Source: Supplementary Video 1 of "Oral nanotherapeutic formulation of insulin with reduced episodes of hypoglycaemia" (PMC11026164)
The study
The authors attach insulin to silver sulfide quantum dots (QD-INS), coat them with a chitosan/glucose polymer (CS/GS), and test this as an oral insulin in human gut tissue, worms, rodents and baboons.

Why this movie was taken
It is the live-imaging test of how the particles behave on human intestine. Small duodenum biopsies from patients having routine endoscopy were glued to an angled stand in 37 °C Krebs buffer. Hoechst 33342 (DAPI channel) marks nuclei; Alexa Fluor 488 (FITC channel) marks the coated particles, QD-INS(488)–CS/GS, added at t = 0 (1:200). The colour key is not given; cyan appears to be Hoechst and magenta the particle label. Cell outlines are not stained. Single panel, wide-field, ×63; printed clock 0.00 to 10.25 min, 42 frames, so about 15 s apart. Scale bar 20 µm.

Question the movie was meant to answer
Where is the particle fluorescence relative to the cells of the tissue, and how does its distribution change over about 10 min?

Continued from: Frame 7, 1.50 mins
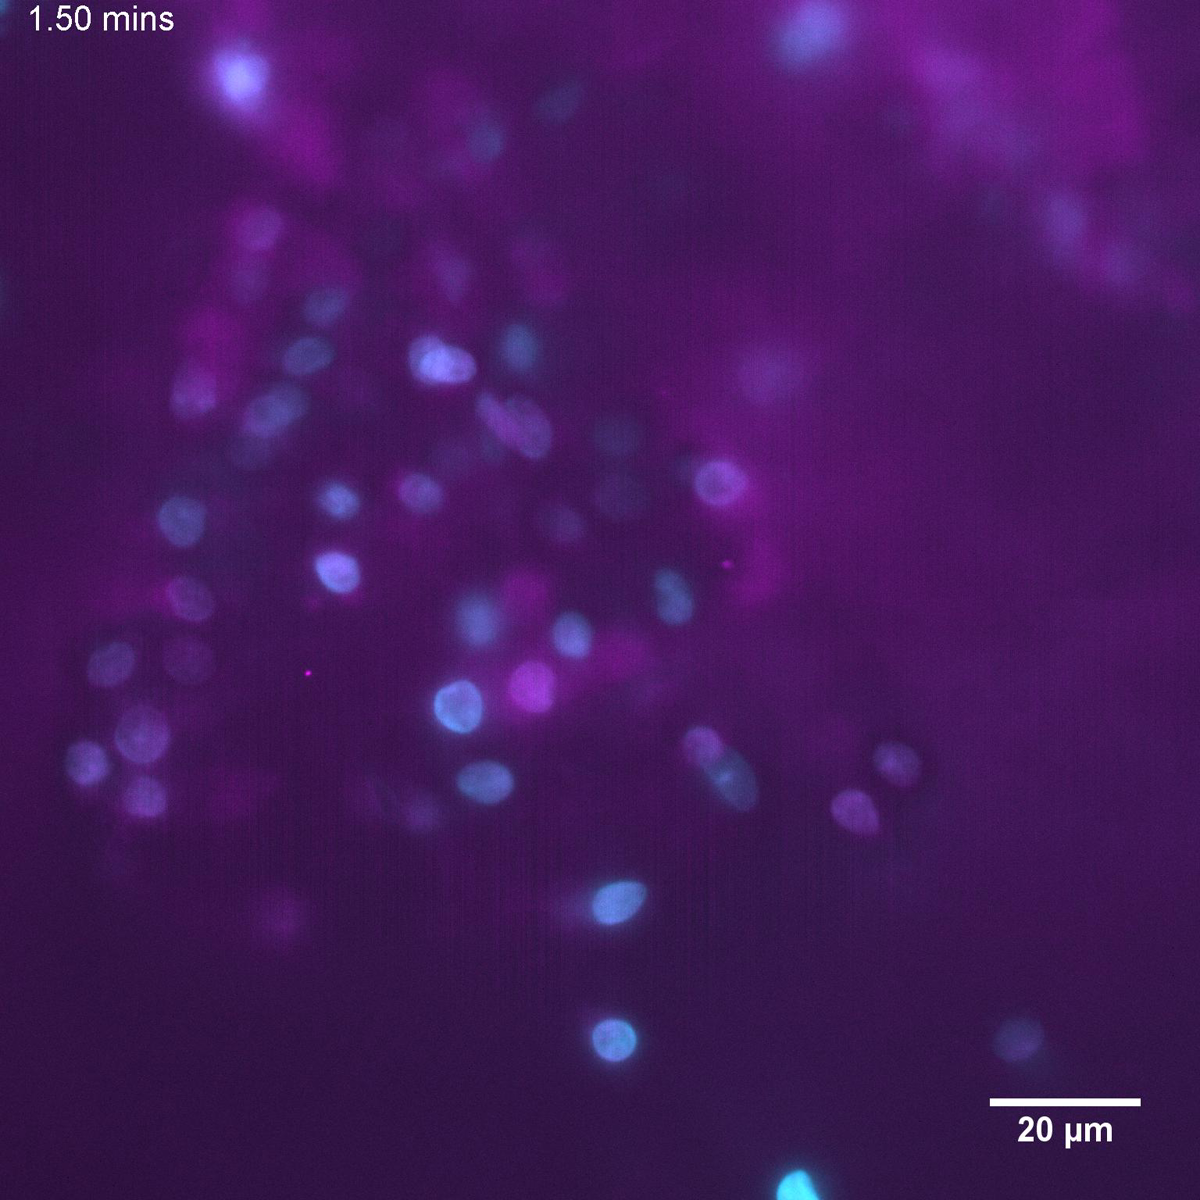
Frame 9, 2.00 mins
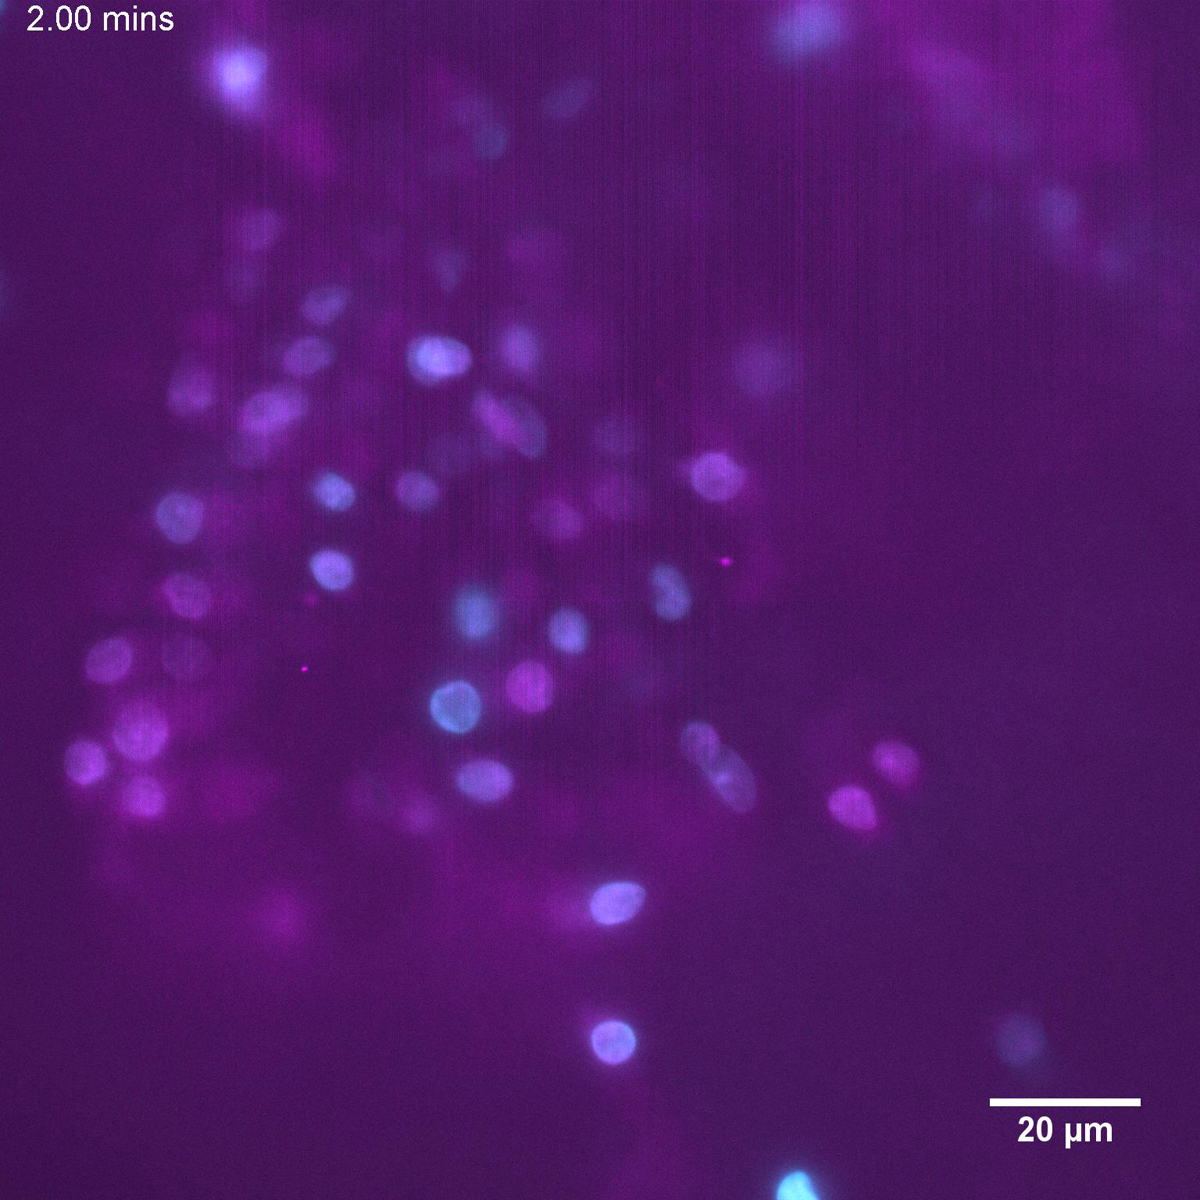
One set of cells gains particle label that a gain shift cannot explain. At 1.75 the bath dips, yet nuclei of the flank pair, the cluster, the isolated lower cells and one lower central cell brighten further above their surroundings. By 2.00 this excess is about double its 1.50 level. Central cells do not share this: most keep a roughly constant excess, and the patches beside the label-filled nucleus fade. The two brightest central nuclei still stand modestly above their surroundings.

The fluid pattern shifts too, brightening around the lower cells and fading near the upper tissue edge. The label-gaining cells lie nearer this brighter region, so local bath, or light from it above or below focus, may drive the change. The flank pair's dark margins have gone, which weakens exclusion there.

The new signal follows nuclear outlines, without vesicle-like puncta, and appears in many cells together. That suits freed dye binding in one exposed layer, or a shared optical change, better than endocytosis. Both specks still move with the tissue.

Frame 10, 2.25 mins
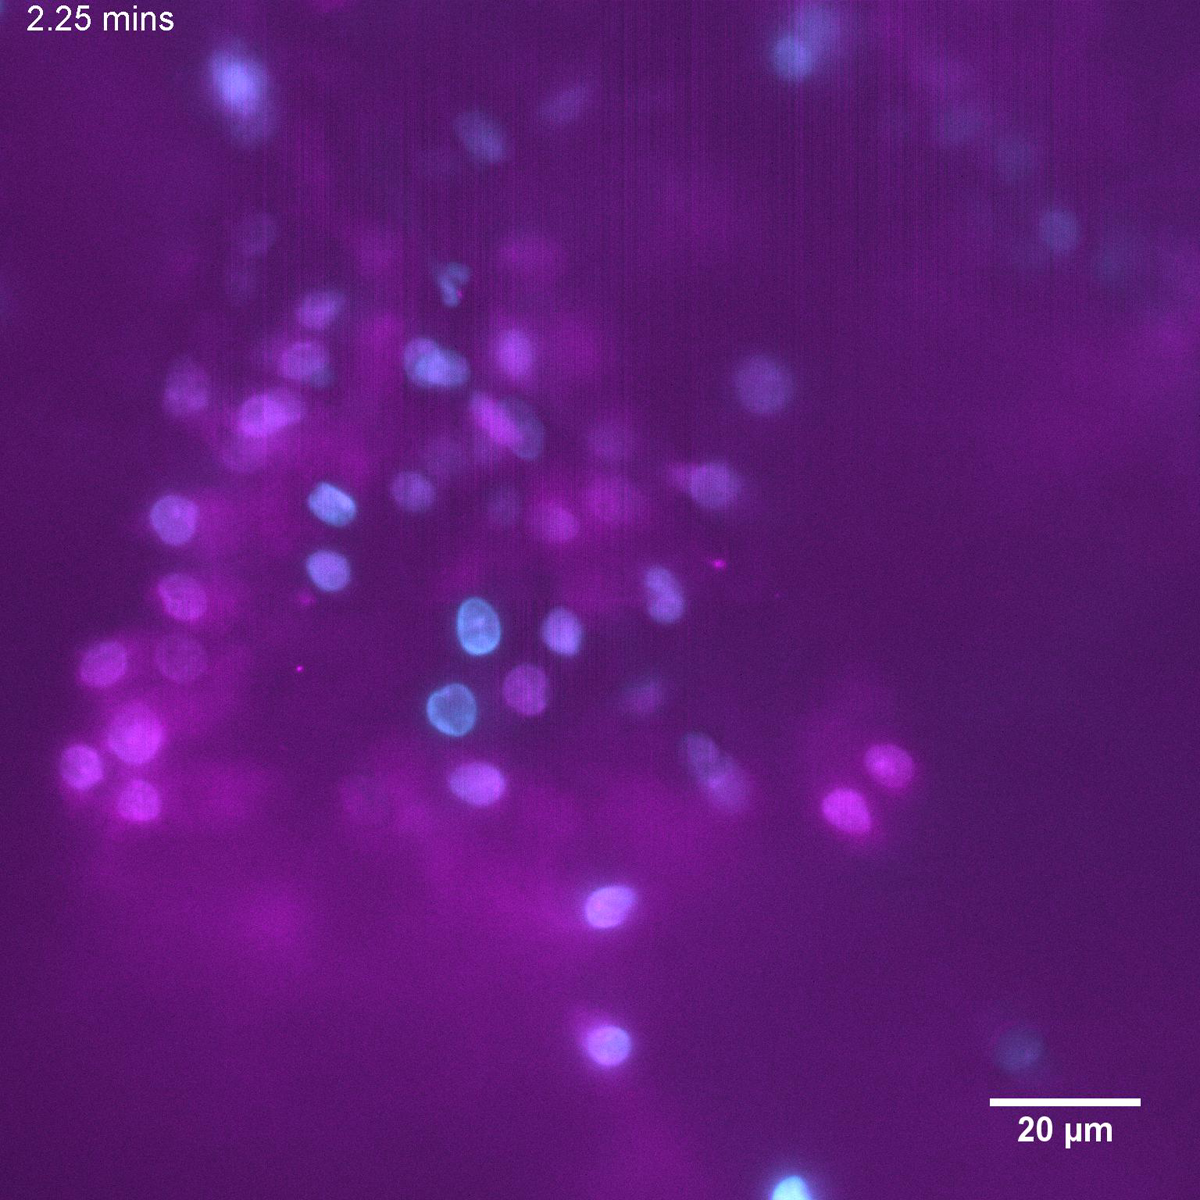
The outer cells reach their strongest particle label so far. Nuclei of the flank pair are now up to twice as bright as the fluid, and the cluster, isolated lower cells and one lower central nucleus rise with them. Label displaced by an intact cell could not make it brighter than the bath, so dye must lie in or over these cells. A diffuse skirt also surrounds the flank nuclei where dark margins were; it could be cytoplasmic label or blur. Diffuse label gathers around the lower cells too.

The central cells do not follow. The upper of the two brightest nuclei keeps a granular, rimmed signal about a third above its surroundings, and the lower shows little more than a rim. Strong Hoechst can hide such label, while nuclei with strong Hoechst but little label argue against simple bleed-through.

The central label-filled nucleus loses signal, so it is not steadily accumulating; bleaching, dye loss or focus could explain that. The small lobed nucleus resolves into segments, which suggests a granulocyte or a dying cell rather than an enterocyte, so some cells may belong to the tissue beneath the epithelium.

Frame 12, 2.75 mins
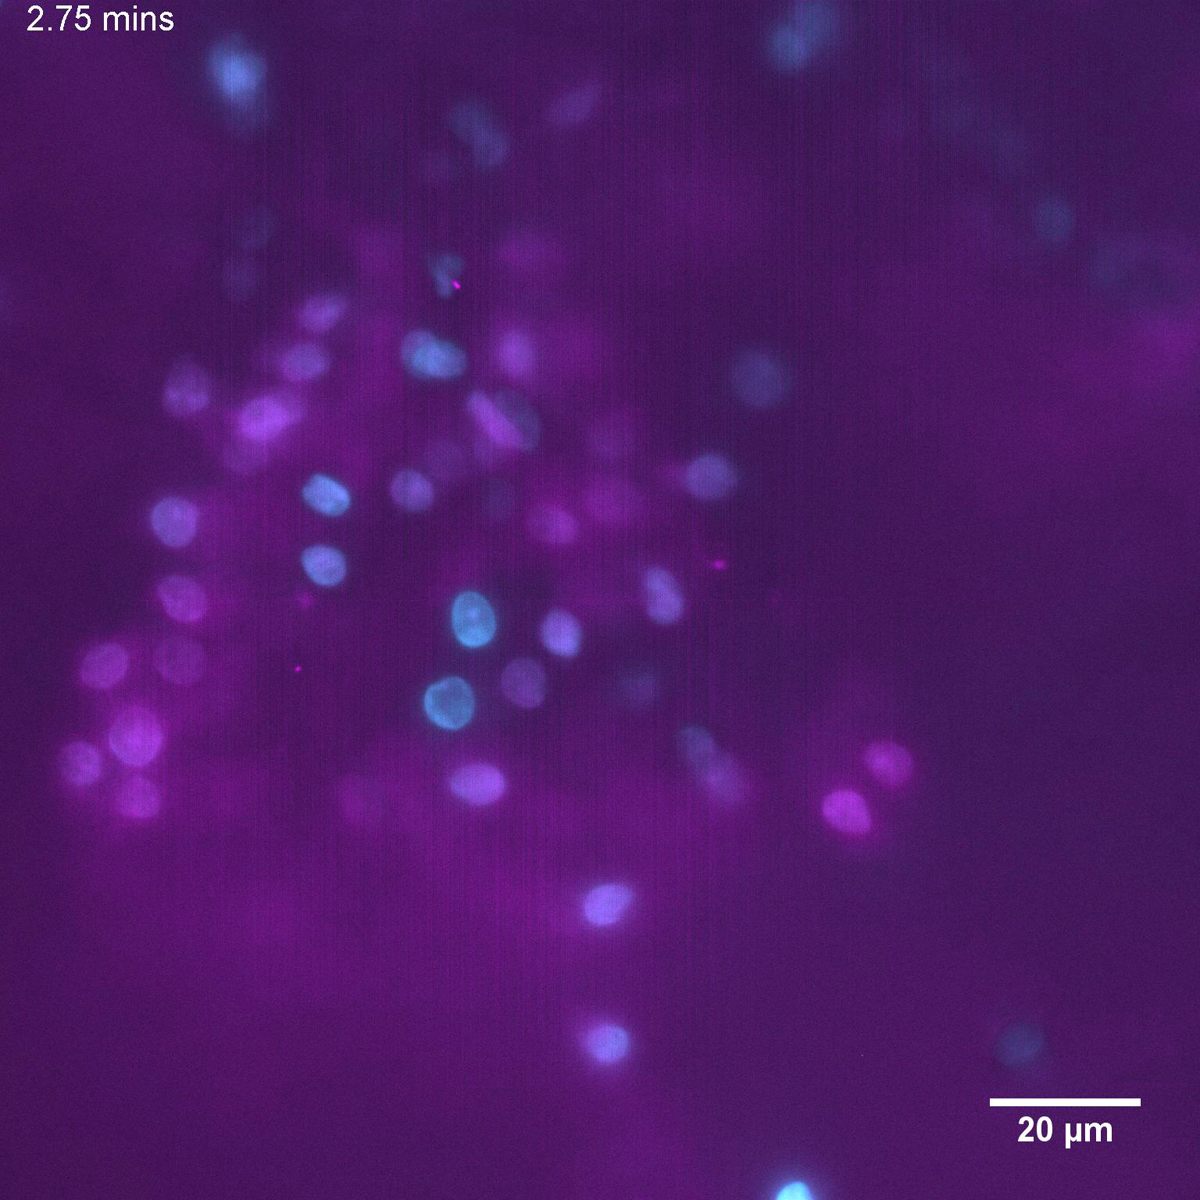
The outer cells hold most of their particle label as the fluid loses it, while the central cells lose theirs faster. Through 2.50 and 2.75 the flank pair, the cluster, the isolated lower nuclei and one lower central nucleus dim roughly with the bath and remain about one and a half times as bright as their surroundings. This fits label in weak, reversible association with those cells, although light from out-of-focus fluid could follow the bath in the same way. The label-filled central nucleus and the two brightest central nuclei fall toward background.

Motion makes the same division. The central nuclei shift about 1–1.5 µm while the flank, cluster and lower cells, with the older specks, move less than 0.5 µm. They probably lie in different layers, so which cells carry label may depend on depth and exposure rather than on cell type.

A speck, faint at 2.25, becomes distinct beside the lobed nucleus and stays there. It may be an aggregate coming into focus or sticking to that cell; internalisation is not shown.

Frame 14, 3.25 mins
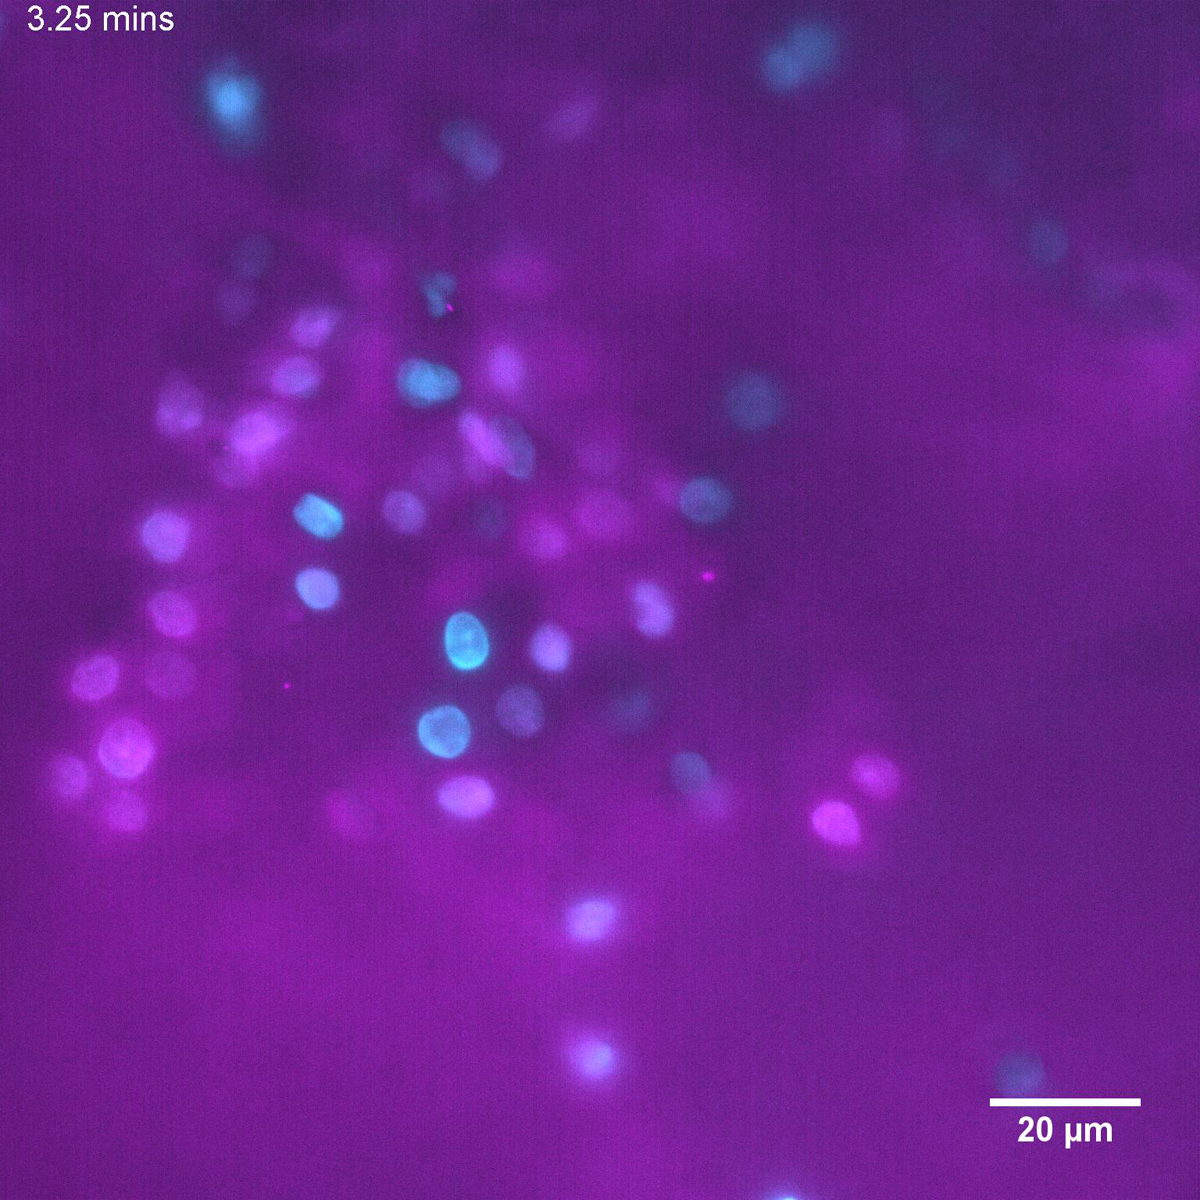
The two cell layers now show opposite label contrast. At 3.00 the flank pair, cluster and lower cells remain tinted with the fluid still dim. At 3.25 the label surges almost everywhere and these cells brighten with it, but most central nuclei drop to or below their surroundings, and the lobed cell and the large nucleus beneath it become blurred shadows. The two brightest central nuclei also lose their remaining excess. Because many cells flip together within 15–30 s, a shared cause such as bright fluid above or below that layer, or a focus change in the particle channel, is likelier than each cell releasing label.

The tissue slides unevenly along the same division: central nuclei move about 3–3.5 µm and the flank, cluster and lower cells about 2–2.5 µm. The label-holding cells may sit in a more exposed or damaged layer, though depth is not resolved. The speck beside the lobed nucleus keeps pace with it, so it is probably attached in that layer, not necessarily inside the cell.

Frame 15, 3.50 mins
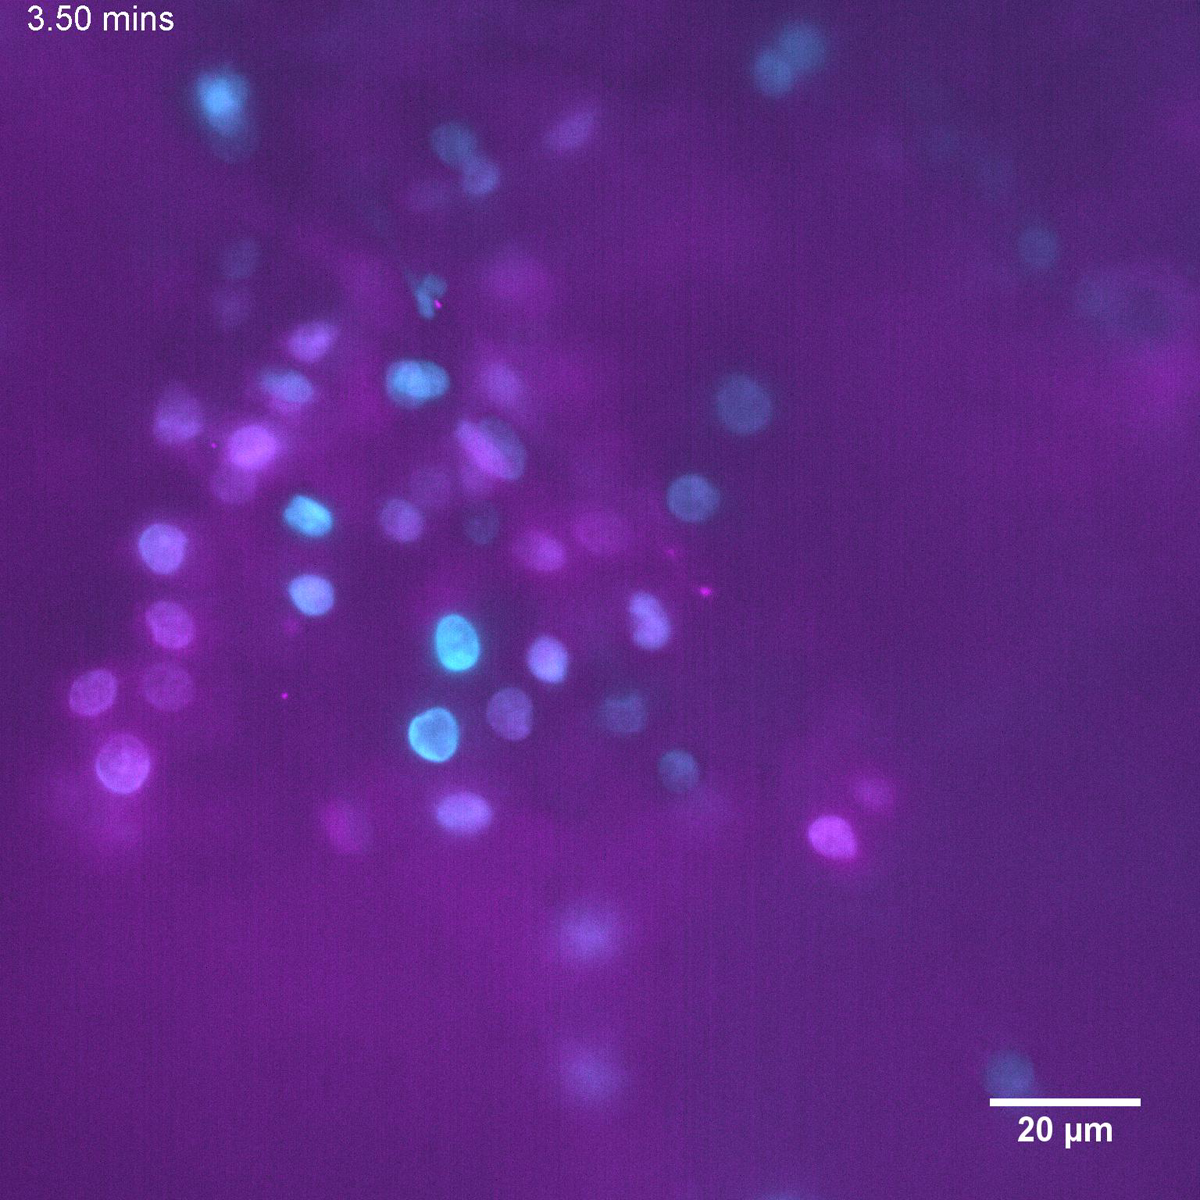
The tissue behaves like two overlapping cell populations that slide differently, and particle label largely follows that division. Most label-poor cells, including the two clear central ones, shift about 1–1.5 µm sideways, whereas the flank pair, the cluster's largest cell and several tinted central cells move about 2 µm toward the lower cells. Tinted nuclei mostly keep a single outline, so this strengthens the layer explanation over channel delay. The label-rich layer is probably more exposed or damaged, while the label-poor layer seems better protected.

Uptake does not visibly increase. Haze falls again, yet one flank cell and the largest cluster nucleus still hold label. The other flank cell, the smaller cluster nuclei and the isolated lower cells blur as upper nuclei resolve, so a tilted or settling biopsy explains their loss better than release of particles.

The lobed cell's speck moves with it, while the two older specks follow the tinted layer: each is probably tethered locally, with internalisation still unproven.

